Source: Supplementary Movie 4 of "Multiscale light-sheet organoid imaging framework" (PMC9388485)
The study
The authors grow mouse intestinal organoids from single cells, film them for days on a dual-illumination inverted light-sheet microscope, and use software to segment the organoid, lumen, cells and nuclei in 3D and to follow cells through lineage trees.

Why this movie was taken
It is a late excerpt of one long recording (recording 001, an organoid of the budding type), chosen to follow selected cells whose earlier history is known from the lineage tree. No drug treatment is stated for this recording. H2B-mCherry labels nuclei (gray) and the membrane peptide mem9-GFP labels membranes (red). Single panel; it looks like one optical section rather than a projection, though the legend does not say. A yellow arrow appears in some frames; its meaning is not stated, but it presumably points to a cell of interest. Stacks were taken every 10 min; the printed clock runs from 82:50 to 86:10 (hh:mm). Some frames in the file are repeats. Scale bar 20 µm.

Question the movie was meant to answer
What happens to the tracked cells over these hours, and where in the organoid are they?

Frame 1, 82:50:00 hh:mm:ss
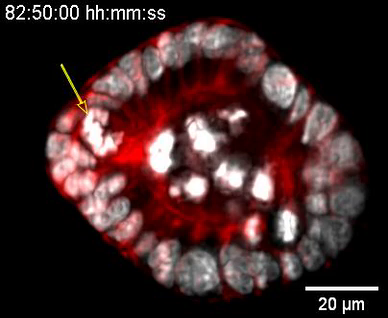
This mouse intestinal organoid is a single-layered epithelium enclosing a lumen. H2B-mCherry shows nuclei lined up basally around the rim, while mem9-GFP shows membranes reaching inward to the apical surface. In intestinal epithelium generally, stem and progenitor cells renew the layer; their nuclei move apically to divide, daughters reinsert, and dying or surplus cells are extruded into the lumen. Lineage tracking lets this excerpt connect a cell's history to its fate.

The organoid is both proliferating and shedding cells. Compact, very bright chromatin masses in the lumen are most likely extruded dead cells. Near the opposite end from the arrow, a cell on the apical side holds its chromosomes in a narrow bar within a cleared, rounded cell body, consistent with metaphase. Nuclei are small and crowded at the tapered end, possibly an early crypt bud, though no Paneth or stem-cell marker confirms this.

There, the arrowed cell sits inside the nuclear row, still within the epithelium. Its condensed chromatin is ragged, with projecting clumps, and spans roughly 15 µm against about 9 µm for the bar. That suggests a disorganised mitosis, perhaps with excess DNA after an earlier failed division; early death remains possible. Whether the chromatin aligns and separates, or compacts and is expelled, should distinguish them.

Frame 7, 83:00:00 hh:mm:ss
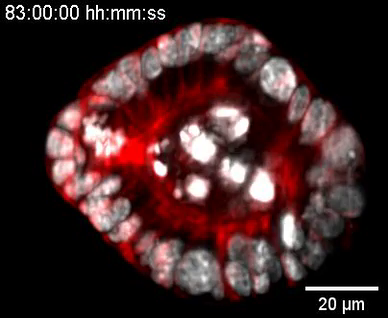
The arrowed cell still has not organised its chromosomes ten minutes on. Its H2B-marked chromatin has loosened from a thick curved band into a ragged cluster of small clumps, about as wide as before and still within the epithelium at the tapered end, beside the mem9-GFP-rich apical surface. It has neither formed a single plate nor rounded into smooth, dense balls, so this favours a prometaphase-like state over death. Probably the spindle is still capturing and rearranging chromosomes, slowed if there are too many, but spindle and ploidy are not visible here.

The metaphase cell at the opposite end has progressed or turned: its chromatin is now a smoother, more compact bar nearer the nuclear row, and the clear cytoplasm around it is mostly lost. One daughter set in late anaphase or telophase would fit, but no sister set is visible in this section, so division is unconfirmed.

In the lumen, the large bilobed mass is replaced by small fragments, through breakup or drift out of the section.

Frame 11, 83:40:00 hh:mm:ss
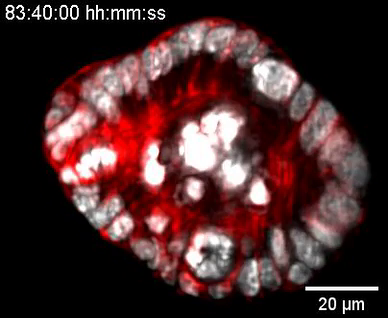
The mitotic cell at the tapered end most likely completed its division. By 83:10 its ragged H2B-mCherry cluster was replaced by two condensed masses about 13 µm apart, separated by mem9-GFP signal. By 83:30 both positions held softer, larger nuclei, as expected when chromosomes decondense in daughters rejoining the layer. This argues against death and against my suggestion of a stalled, disorganised mitosis. Two neighbouring cells dividing together remains possible, because one mass sat alone in a cleared, rounded cell body.

Toward the opposite end, another cell divided more clearly. Its chromosomes were condensed at 83:10, became two parallel bars about 10 µm apart at 83:20 and 83:30, and at least one set has since decondensed. The sets separated along the epithelium, which would keep both daughters in it.

Two more cells now enter mitosis: one beside the first division, with clumped chromosomes, and one whose large nucleus has become a chromosome ring in a rounded, apically shifted cell, probably prometaphase. That nucleus was already about 12 µm wide, suggesting G2 or extra DNA.

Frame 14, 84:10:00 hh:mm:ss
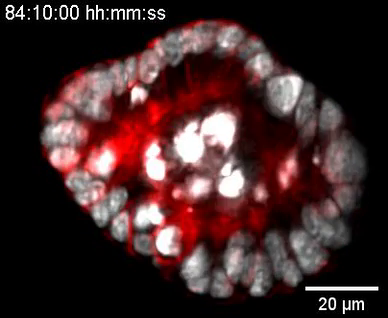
The ring cell probably separated its chromosomes within ten minutes. At 83:50 two paler H2B-mCherry bands, about 7 µm apart, lay within the mem9-GFP outline where the ring had been, as expected of separating sets. Flush against them was a much denser bar, about 12 µm long, and at 84:00 a ragged, curved mass about 15 µm long lay there. This could be a neighbour in mitosis, or a third chromosome set from a large cell with extra DNA; one section cannot decide. By 84:10 a smooth, compact mass sat in the nuclear row beside softer nuclei, as expected of a daughter re-forming its nucleus, but a sister cannot be assigned confidently.

Just apical to it, a small nucleus at 83:40 gave way to a condensed bar, then a clumped and finally two-lobed mass. That suggests another mitosis; fragmentation during death is less likely but not excluded.

At the tapered end, the chromosomes spread into a ragged cluster with projecting arms at 83:50, then became a small compact mass at one side of a rounded cell. This fits prometaphase followed by segregation, with the sister out of section. The large nucleus across the lumen has not entered mitosis, so size alone was weak evidence for G2.

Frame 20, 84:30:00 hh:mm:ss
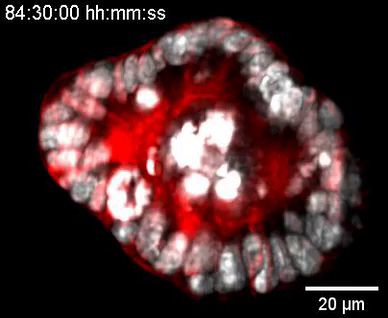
A cell on the flank beside the tapered end enters mitosis. At 84:20 its large oval nucleus, about 15 µm long, has thread-like H2B-mCherry texture, as in prophase. By 84:30 it is a bright ring of condensed chromosomes, about 12 by 14 µm, with an empty centre. Chromosomes in prometaphase typically form such a ring around the developing spindle. Its size may mean extra DNA, but one section cannot measure ploidy.

Just along the layer, the compact and two-lobed masses have softened into ordinary-looking nuclei in the row. This supports daughters decondensing after mitosis, and argues against the death I had left open for the two-lobed mass. The compact mass at the tapered end also softens.

Two arrows at 84:20 mark interphase nuclei there, about 11 µm apart. Nuclei near both positions can be followed frame by frame back to the two masses of 83:10, so these are probably the daughters of the first arrowed cell.

On the opposite flank, an apically placed patchy, cup-shaped nucleus becomes a smooth, dense ball: either death before extrusion or a tightly packed mitosis.

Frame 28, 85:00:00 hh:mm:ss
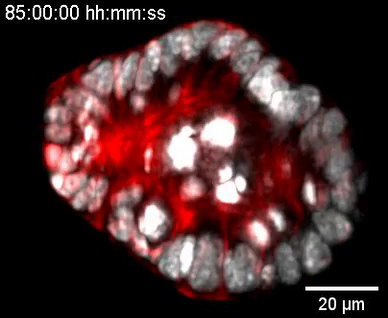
The arrowed cell at the tapered end is probably dying, while cells elsewhere along the apical side pass through mitosis. Through 84:40 the lower arrowed nucleus was an elongated one in the row. At 84:50 the arrow marks a clumpy H2B-mCherry mass, about 9 by 4 µm, some 9 µm nearer the mem9-GFP-rich apical surface. It resembles a metaphase plate, but by 85:00 several unequal pieces lie there instead of two matched bars. Tracked mouse organoid cells take about 12 hours or more to cycle (PMC9708068), so a daughter born near 83:10 should not divide again yet. Apoptotic collapse and fragmentation fits better; identity between arrows rests on position.

On the lower flank, two apical cells carry rosette-like chromosomes at 84:40 and 84:50; at 85:00 two short parallel bars lie there, from two plates or one anaphase.

The flank ring fills into a ragged mass at 84:40. By 84:50 only a small condensed spot beside a mem9-GFP-bright rounded body remains, so its outcome is unknown. A compact mass in a cleared, rounded cell nearby may be another mitosis. On the opposite flank a second dense mass joins the ball, about 10 µm along the layer, and both fade by 85:00 without visible extrusion: sisters or dying cells.

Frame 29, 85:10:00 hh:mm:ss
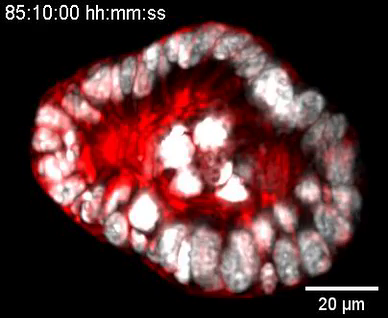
The two condensed bars on the lower flank have softened into rounder, larger nuclei, now about 7 µm apart instead of 6 µm. This favours one anaphase over two metaphase plates: the daughters are probably decondensing their chromatin while still apical, before moving back basally. The nearby bar on the end wall has also become a softer, rounded mass, consistent with a daughter after division, though no sister is visible.

At the tapered end, the arrowed cell's chromatin persists as small, dense pieces on the apical side of the nuclear row, the two clearest about 4 µm long and 5 µm apart. They have neither moved apart nor decondensed as the lower-flank daughters have, which supports apoptotic fragments still held in the epithelium. A section shift prevents matching every piece.

In the rounded apical cell on the adjacent flank, patchy H2B-mCherry has become a smooth, saturated mass roughly 8 by 10 µm, although all nuclei look somewhat brighter here. It could be a metaphase plate seen face-on or chromatin collapsing in death; expulsion into the lumen would support the latter. Nuclei at the tapered end have rearranged together, suggesting the section shifted.

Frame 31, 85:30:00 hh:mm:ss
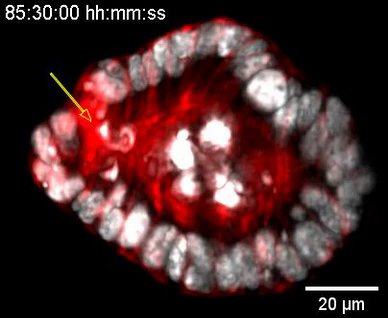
The organoid appears to be shedding dying cells into the lumen at the tapered end. The arrow now marks a small, dense cap of H2B-mCherry joined to a curled, paler body, and a second crescent lies about 11 µm away, both detached from the nuclear row. Caps and crescents of condensed chromatin are typical of apoptosis. At 85:20 several dense clumps were still in the epithelium there, so extrusion may have been rapid, although one luminal fragment was already present. The arrow implies that these are remains of the cell marked at 84:50, whose chromatin had broken into pieces on the apical side of the layer; the section alone cannot show which piece became which. A mem9-GFP-rich gap now separates nuclei at this site, perhaps where neighbours are closing in, but a section shift could also open it.

On the adjacent flank, the saturated mass has softened into an oval nucleus within the row, which argues against death. The daughters on the lower flank have probably moved basally among their neighbours. On the opposite flank, patchy chromatin gives way to a smooth, round nucleus about 11 µm wide, which looks interphase and possibly pre-mitotic.

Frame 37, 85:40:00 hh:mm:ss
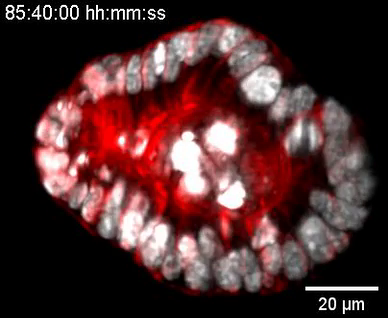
The tapered end continues to clear apoptotic material into the lumen while its epithelium appears to stay continuous. The arrowed cell's dense H2B-mCherry cap and curled body have moved roughly 5 µm farther from the nuclear row, and the curl has become shorter and broken. This supports extrusion of a dying cell. The nearby crescent is no longer recognisable; several smaller clumps lie along the apical side, consistent with fragmentation, although other debris may have entered the section. Small bodies and nuclei now occupy much of the mem9-GFP-rich gap. Neighbours probably closed in beneath the extruded cell, as in other epithelia, but a section shift could contribute. Dense specks among the remaining nuclei could be more dying cells or engulfed debris.

Near the opposite end, a rounded apical cell shows two parallel chromatin bands about 4 µm apart: either sets beginning to separate or the two sides of a hollow chromosome ring cut across. It was not evident ten minutes earlier, so it may have entered the section. The large round nucleus nearby remains uncondensed.

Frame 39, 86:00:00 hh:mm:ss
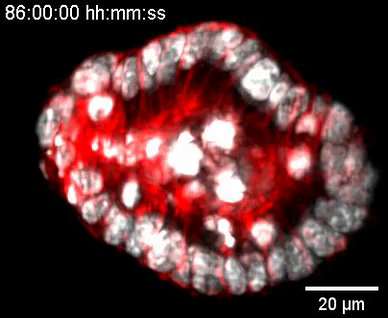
Apoptotic material accumulates at the tapered end while other apical cells condense their chromatin. Small dense bodies multiply in the nearby lumen, and others sit low in a disordered epithelium, so more than one cell has probably died, although some material may have entered the section. Beside the upper flank there, a nucleus reduced to a pale cap on a mem9-GFP-rich body at 85:50 has become a smooth, dense H2B-mCherry cup about 7 µm wide. Apoptosis or a mitosis would fit: nuclei look brighter throughout, so saturation alone does not show condensation.

Near the opposite end, the banded cell shows a hollow chromatin ring about 10 µm across at 85:50, so it was probably in prometaphase, with the bands as the ring's two sides. By 86:00 two compact masses lie about 11 µm apart, on either side of where the ring had been. That fits rapid segregation, although their unequal size in this section leaves apoptotic collapse possible.

On the lower flank, two ragged chromatin clumps give way to compact masses, one in a cleared, rounded cell as in metaphase. The large round nucleus looks patchier, possibly early prophase.

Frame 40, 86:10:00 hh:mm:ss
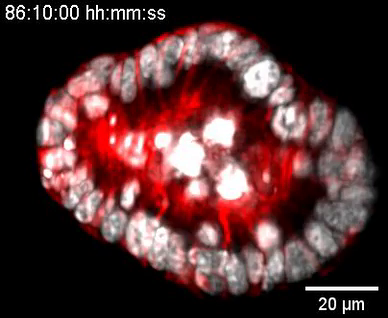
The tapered end looks more like a continuous epithelium again, although dead material remains in and beside it. Nuclei now line most of its wall, where mem9-GFP signal and scattered fragments dominated, so neighbours may be closing ranks, though a section shift could contribute. Despite the cell losses the organoid has grown longer along roughly this axis: its outline in this section is about 95 µm long, against 87 µm at 82:50, at nearly the same width. Two smooth, dense H2B-mCherry spheres, about 2–3 µm wide, sit within or against the layer; they are probably apoptotic bodies, perhaps engulfed by neighbours. The luminal fragments have rearranged without dispersing.

The dense cup nearby has become a paler, uneven nucleus about 6 µm wide beside the layer. This argues against apoptosis there; a mitotic cell decondensing its chromatin fits better.

The two apical masses on the lower flank have also softened and rounded, probably as post-mitotic nuclei, but 16 µm apart they need not be sisters. Near the opposite end, the paired masses are largely lost, leaving their fate unresolved; a rounded nucleus with a condensed core appears nearby. The large round nucleus keeps dark, nucleolus-like gaps, so mitotic entry remains unconfirmed.

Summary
This organoid is a closed, single-layered epithelium that adds cells by division and sheds dead ones into its lumen. Dividing cells condense H2B-mCherry chromatin apically, and daughter nuclei appear to return to the row, as reported for intestinal organoids (PMC6023609). Around 83:10–83:30 the first arrowed cell at the tapered end probably divided, and another toward the opposite end separated two chromosome sets more clearly. Further condensations followed on both lower flanks, including a probable anaphase at 85:00 whose daughters had softened by 85:10. At the tapered end, the cell arrowed at 84:50 condensed apically, broke into unequal pieces by 85:00, and at 85:30–85:40 dense caps and crescents lay in the lumen. This fits apoptosis and extrusion. By 86:10 nuclei again lined most of that wall, though cells moving through one section could look similar. Meanwhile the outline lengthened from about 87 to 95 µm at nearly constant width. Dead material persisted in the lumen throughout, as expected without an outlet.

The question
The movie answers this largely, with the arrows and legend. The legend describes the tracked cells as progeny of merged nuclei that end in a growing bud and are discarded into the lumen. The first arrowed cell (82:50–83:00) has ragged chromatin covering about 43 µm² in the section, against 24 µm² for a nearby metaphase bar, which suits excess DNA. It probably divides by 83:10; the arrows at 84:20 mark two interphase nuclei that can be followed back to it. One daughter then probably condenses by 84:50, fragments by 85:00 and lies in the lumen by 85:30, about two hours after birth. The tapered end is the bud: in Movie 1 what appears to be the same organoid extends a long bud there by 90 hours. The other daughter's fate is not established, and identity between arrows cannot be proved from one section.

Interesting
1. *Death soon after division.* Extra DNA from a merged nucleus may have missegregated at the 83:10 division and made the daughter inviable, or this region may simply have high turnover. Confidence is low to moderate. In tracked organoids only one sister often dies (14% of pairs, against 9% with both; PMC9708068), so the other may survive. The full lineage tree, with caspase-3 and p53 reporters, could test whether irregular mitoses predict death.

2. *Dense bodies inside the wall.* The 2–3 µm spheres at the tapered end at 86:10 suggest that neighbours engulf some dead cells rather than all being extruded. Paneth cells can do this in organoids irradiated to induce death (PMC9906427). Confidence is low; the spheres could lie between cells. Membrane segmentation in 3D, lysosome dyes and a Paneth marker would help.

3. *A dent beside the tapered end.* The upper flank's concavity is about 1 µm deep at 82:50, fluctuates, and is 2–4 µm at several later times, including 85:20 and 86:10. With the elongation and the later bud in Movie 1, it may be an early crypt neck. Confidence is moderate for the shape and low for the cause. Curvature measured in 3D, with myosin imaging and inhibition, could test whether contraction drives it.

